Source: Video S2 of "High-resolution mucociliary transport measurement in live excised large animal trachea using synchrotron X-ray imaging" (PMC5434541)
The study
The authors place glass beads on the inner surface of freshly excised normal sheep and pig tracheae, film them by synchrotron phase contrast X-ray imaging (30 keV), and measure mucociliary transport with automated tracking software, with and without rehydrating aerosols.

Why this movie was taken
It is a baseline (no aerosol) run of a pig tracheal segment, about 20 mm long, pinned upright at about 37 °C and seen from the dorsal/ventral direction. The 103 µm beads, which appear as dark dots, were delivered to the caudal end, on the dorsal surface. Blue dots mark beads detected and tracked by the software; beads without reliable tracking are unmarked. The edges of plastic hubs of two syringe needles holding the tissue are at left and right. Single panel, field about 16.6 × 14 mm. Exposures were 250 ms; 15-s blocks spaced 1 min apart were analysed, and the printed clock runs from 0 to 9 min. Playback is 5x.

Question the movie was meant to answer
Do beads on the untreated pig airway surface move, and if so in what direction, how fast and how uniformly?

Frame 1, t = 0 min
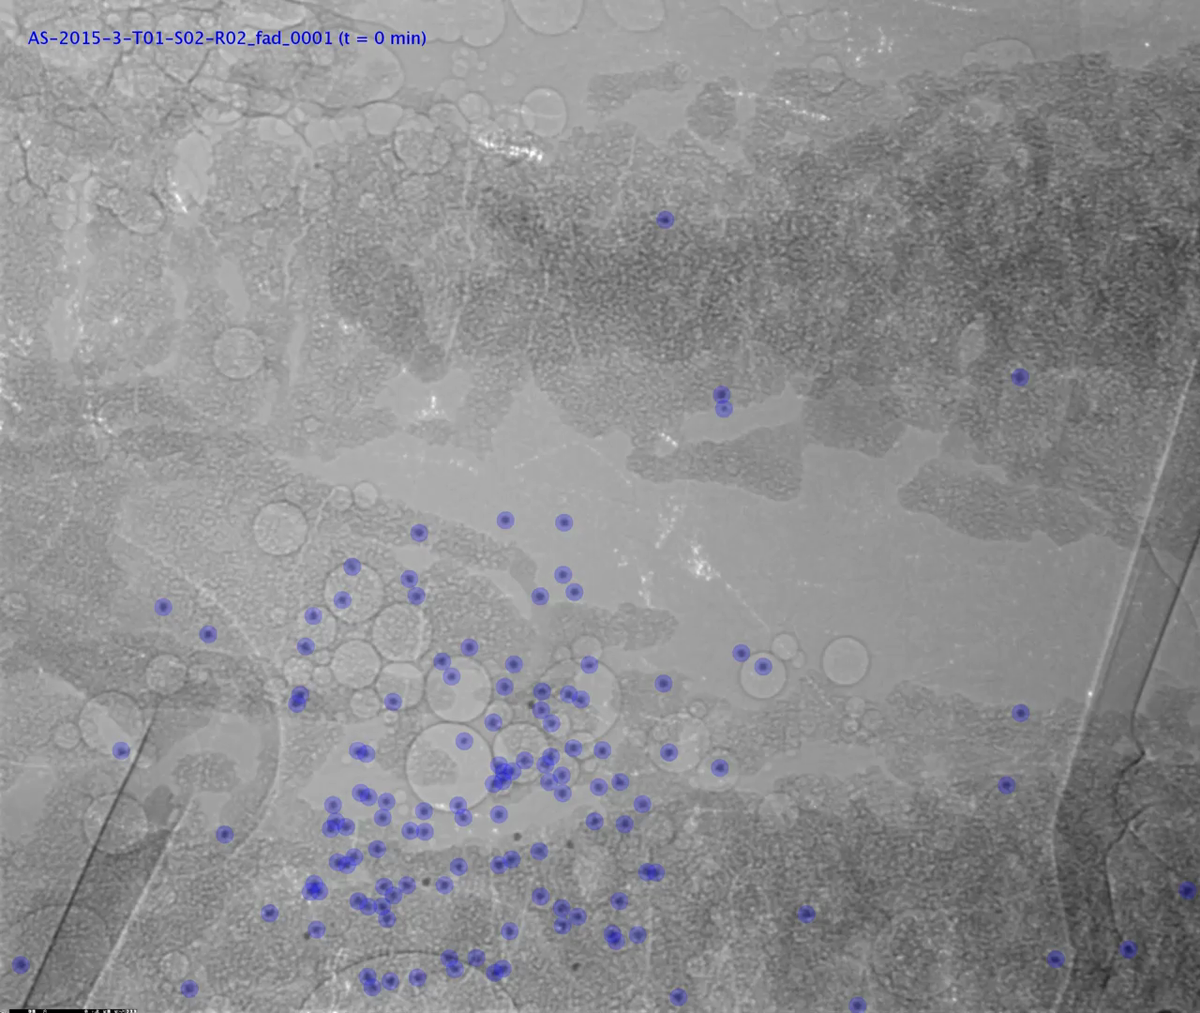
The pig trachea is lined by ciliated cells and mucus-secreting cells, with submucosal glands beneath adding fluid and mucus. In living airways, cilia beat in a thin watery layer and their tips push the overlying mucus toward the larynx, carrying trapped particles with it. Beating needs ATP and warmth but no nerve or blood supply, so excised tissue kept near 37 °C can continue clearing for a while. The 103 µm glass beads act as artificial inhaled particles. They are far larger than a cilium, so each reports the summed push of many cells, resisted by the mucus's adhesion and, depending on how the segment is oriented, by the bead's weight. The run tests whether untreated tissue moves them, and how evenly.

At the start the load is still patchy: most beads sit in a loose swarm nearer one needle hub, presumably the caudal delivery side, with many clumped. A few lie alone several millimetres away, from either scattered delivery or early transport. Round outlines among the swarm are probably air bubbles in surface liquid, which could locally disturb transport. Cilia and mucus are not resolved, and the X-ray projection superimposes both tracheal walls. One frame cannot show whether cilia are beating; tracking marks identify followed beads, not necessarily moving ones.

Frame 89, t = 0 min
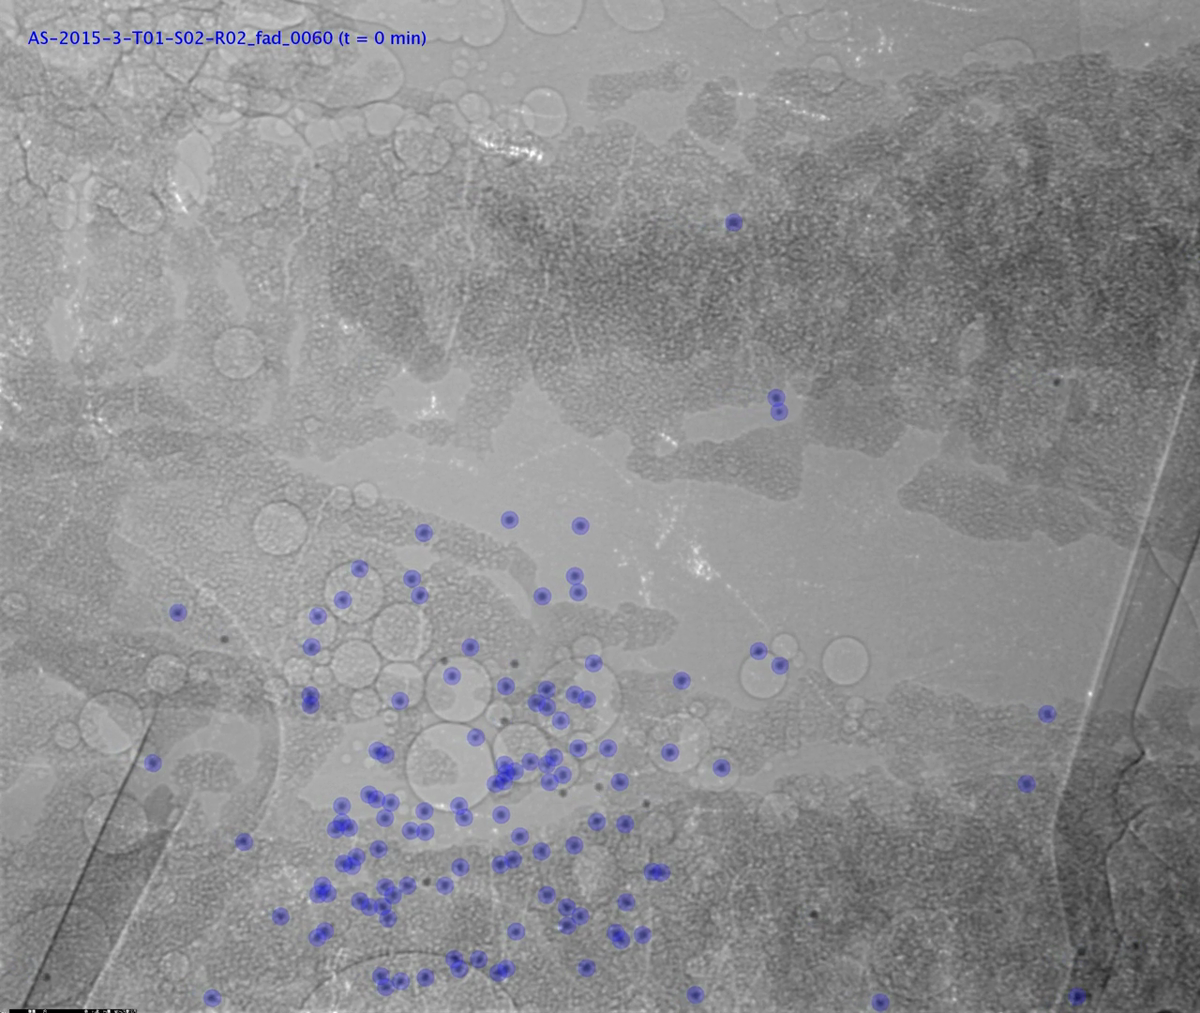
The pig epithelium is clearing particles without blood or nerve supply, though very unevenly, and much of the load has hardly started. Within this first block of about 15 s, the lone bead farthest from the swarm travels about 0.95 mm (roughly 4 mm/min) and an isolated pair about 0.75 mm, while half of the tracked beads move less than about 0.07 mm and more than a quarter are virtually stationary. Moving beads share a direction, from one needle hub toward the other, while tissue outlines and bubbles stay put, so this is not whole-sample drift. The fast beads advance steadily, and the pair keeps its spacing, consistent with riding one cohesive mucus patch over coordinated cilia.

Slow beads probably sit where mucus is thin, sticky or overloaded, where cilia couple poorly, or where mucus has not yet taken hold of them; the movie cannot separate these. In a newborn-pig explant, 102 µm particles stayed still until moving mucus strands captured them (PMC13345036, preprint). The airway axis probably runs between the hubs, with gravity acting largely across the path. Beads also cross stationary bubble outlines, so some bubbles may lie in another layer and not impede them.

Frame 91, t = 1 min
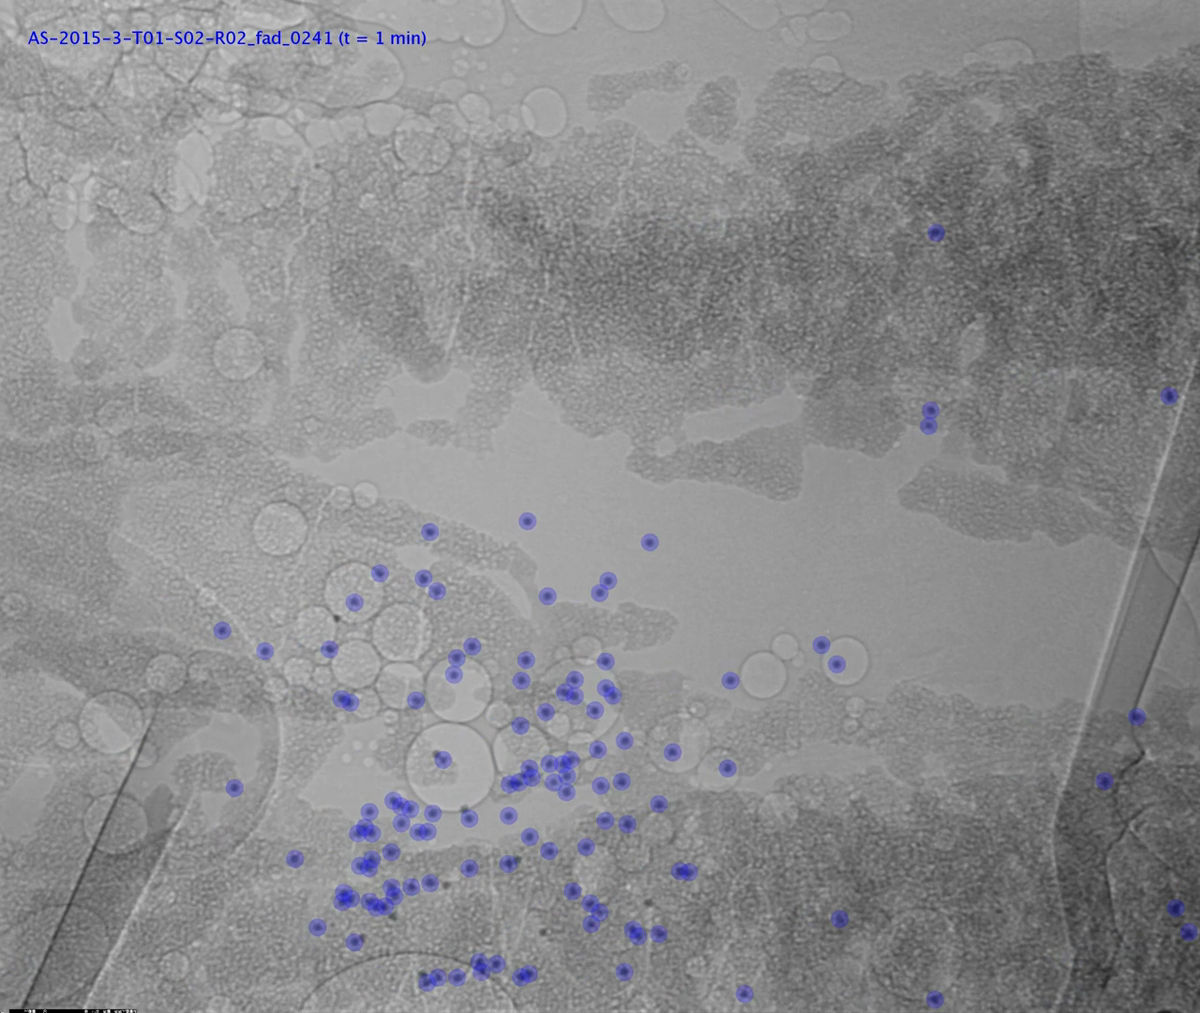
The cilia keep driving mucus from one hub toward the other, and their local speed differences are sorting the beads. The frame numbers put about 45 s between these images. The lone leading bead gains about 2.8 mm (3.7 mm/min) and the isolated pair about 2.1 mm (2.8 mm/min), close to their earlier rates, so transport there is sustained rather than a brief push.

Many clumped beads creep only 0.2-0.35 mm, yet most still advance, so these areas are slow rather than dead. A bead at the swarm's leading edge barely shifts while one about 1 mm away gains roughly 0.7 mm, a contrast that suggests local adhesion or patchy mucus coupling. Two beads on the upstream side gain about 0.8 mm and another about 1.2 mm, so slowness is not simply a property of the delivery end. Clump size and load probably add drag, but slow single beads show this is not the whole explanation. Bubble outlines remain fixed as beads pass over them.

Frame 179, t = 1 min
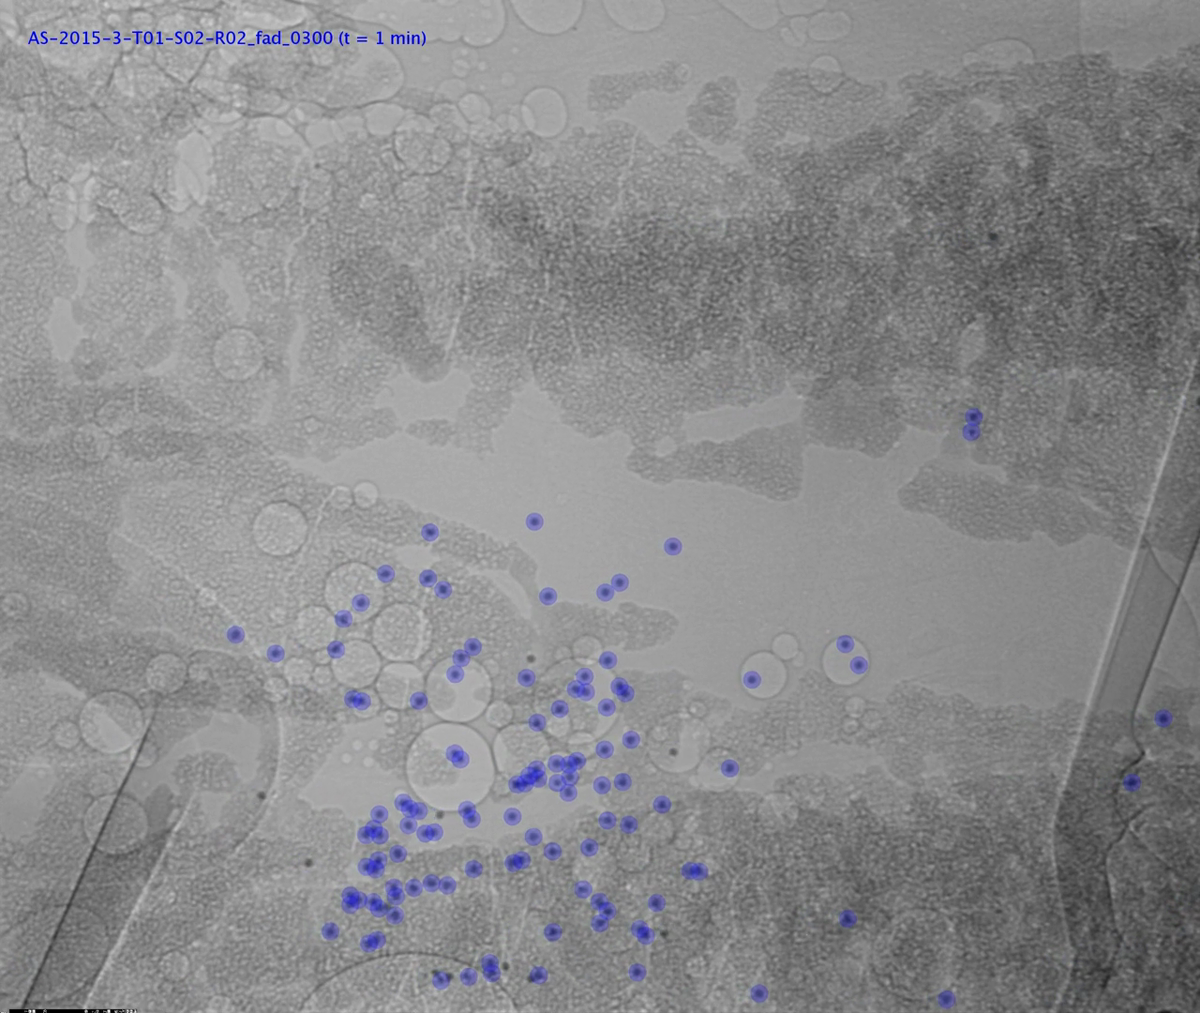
The epithelium is setting more of the stalled load in motion, even as its fastest passengers ease off. Of about 120 beads followed in both blocks, 84 now move faster than at the start and only 23 slower; their typical speed rises from about 0.3 to 0.4 mm/min, and the nearly stationary share of tracked beads falls from over a quarter to about one in eight. Beads are therefore being picked up, perhaps as mucus wraps them or as the surface settles after delivery.

Over these roughly 15 s the lone leading bead advances about 0.8 mm (3.2 mm/min) and the isolated pair about 0.6 mm (2.4 mm/min), both steadily and below their earlier rates. They have probably entered a slower patch of epithelium or mucus, because general drying or fading beating would not speed up most other beads. Beads ahead of the swarm gain about 0.3 mm (1.2-1.35 mm/min, up from about 1.0), yet the swarm's slow leading-edge bead stays nearly fixed, as do several isolated singles, probably anchored by adhesion or poor mucus contact. The leader has lost its tracking mark but is still present, so a missing mark is not clearance.

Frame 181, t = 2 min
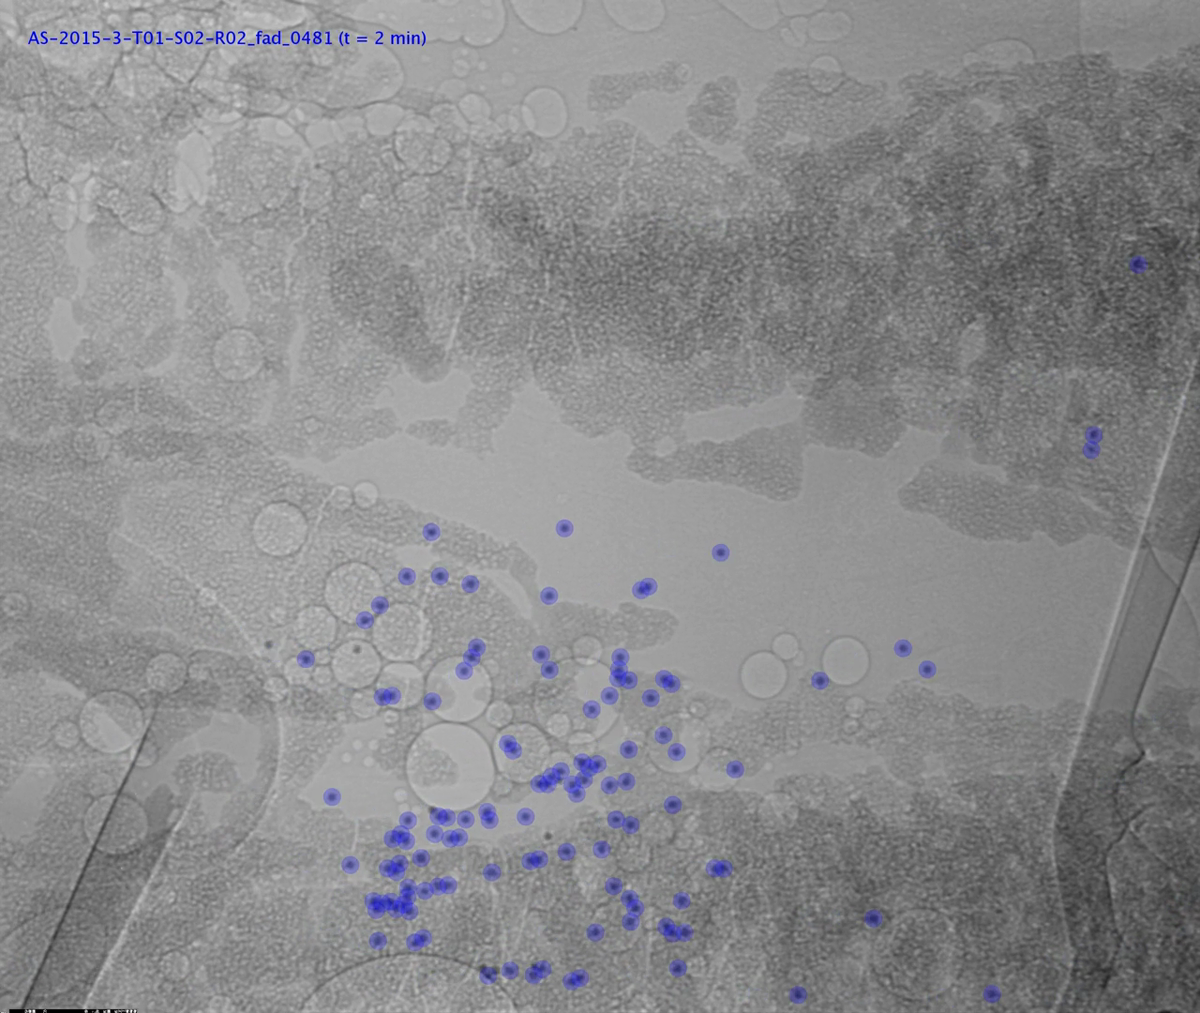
The epithelium keeps clearing toward the same hub, but its fastest tracts continue to slow. Over about 45 s by frame number, the lone leader advances 2.1 mm (about 2.7 mm/min, from roughly 4 at the start) and the isolated pair 1.7 mm (2.2 mm/min). Three beads ahead of the swarm hold 1.1-1.3 mm/min, favouring local slowing over uniform ciliary fading, though drying under the faster tracts remains possible.

Both fast groups slant about 10° downward while many lower beads run nearly level, so local ciliary alignment or surface curvature may steer them, perhaps with gravity helping.

Mucus coupling also varies within the swarm: an upstream straggler gains 1.0 mm, closing on clumps that gain about 0.3-0.4 mm, while several singles stay essentially fixed. Two beads ahead of the swarm draw almost together as the rear one gains on the front one, so mucus there deforms or slips rather than moving as a rigid sheet. Both beads near the far hub are gone, probably carried out of view.

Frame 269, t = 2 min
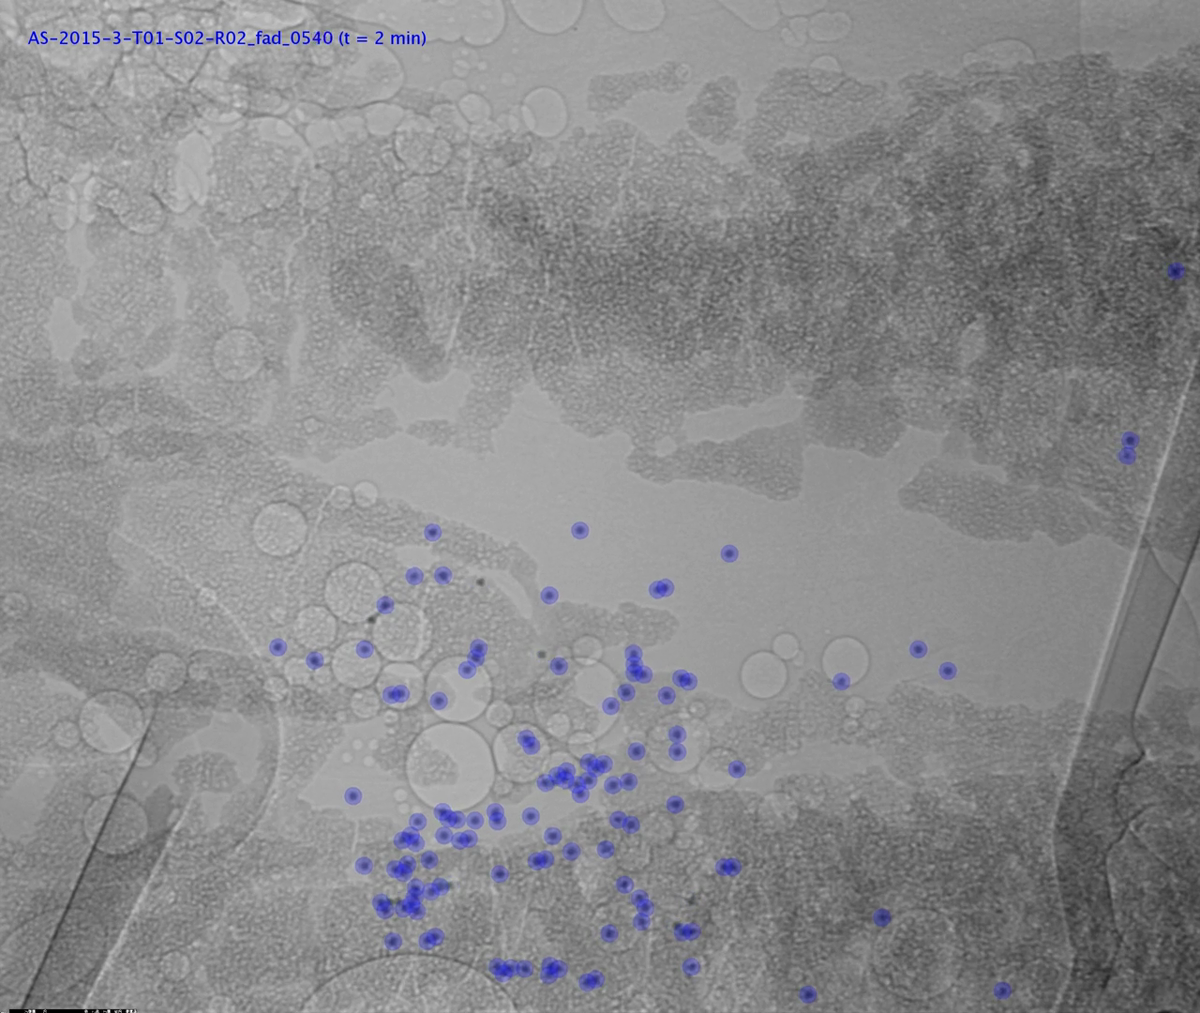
The cilia are now moving most of the load faster while the two pioneers keep slowing, so the gap between the fastest tract and the rest is narrowing from both sides. Over roughly 15 s by frame number, the lone leader and the isolated pair each advance about 0.5 mm, close to 2.1 mm/min, so the leader has lost its advantage. Beads ahead of the swarm make 0.8-1.2 mm/min. Among the other moving beads, 73 of about 120 are faster than a minute ago and 21 slower, with typical speed up from about 0.4 to 0.55 mm/min; rear clumps gain 0.11-0.12 mm and small groups beside them about 0.2 mm. That argues against uniform ciliary fatigue; slower epithelium or mucus near the pinned far end, or local drying there, is more likely for the pioneers.

Mucus coupling changes over remarkably short distances: in one swarm pair that began about 0.25 mm apart, one bead stays fixed while its neighbour moves about 0.15 mm. Because 103 µm beads span many ciliated cells, the holdout is probably stuck by adhesion or poor mucus contact, although the two could lie on different walls superimposed in projection.

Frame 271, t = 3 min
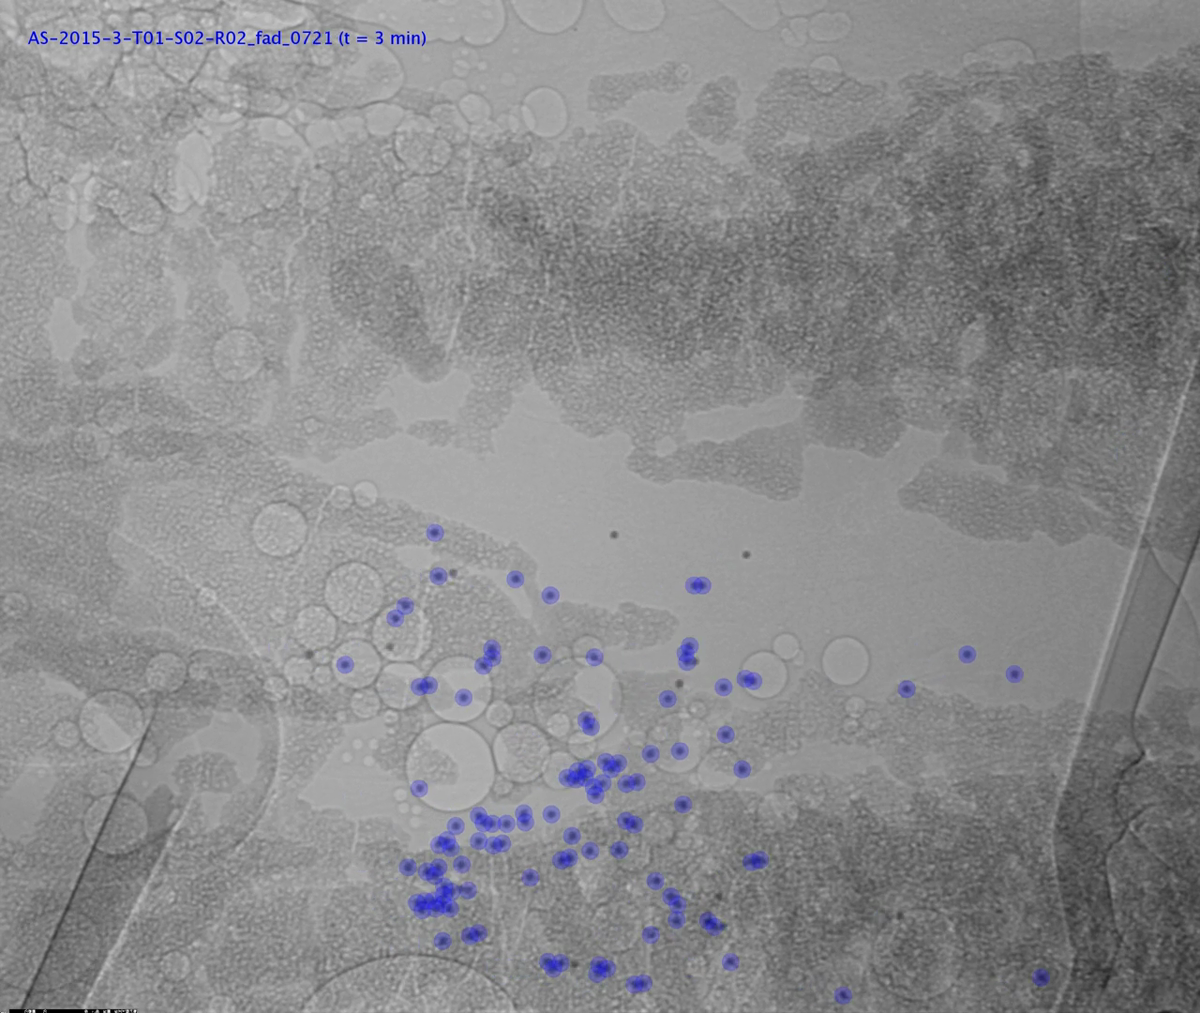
The epithelium is still clearing the deposited load, while the fast pioneers are gone. Over about 45 s by frame number, the lone leader and the isolated pair leave the field; at their last speed of about 2.1 mm/min they would have travelled about 1.6 mm, more than enough to carry them out, so export is likelier than detachment. Two of the three beads ahead of the swarm hold about 1.2 mm/min and the third about 0.9.

The swarm's lower and rear clumps gain roughly 0.5-0.7 mm, more than the 0.3-0.4 mm noted over earlier equal intervals. This weakens tissue-wide ciliary failure or drying as explanations for the pioneers' slowing. Coupling remains local: one small clump advances about 0.8 mm and closes on a larger clump just ahead that gains only 0.25 mm, while three singles upstream stay fixed. Crowding and local adhesion probably add drag, since neighbouring cilia clearly still generate transport.

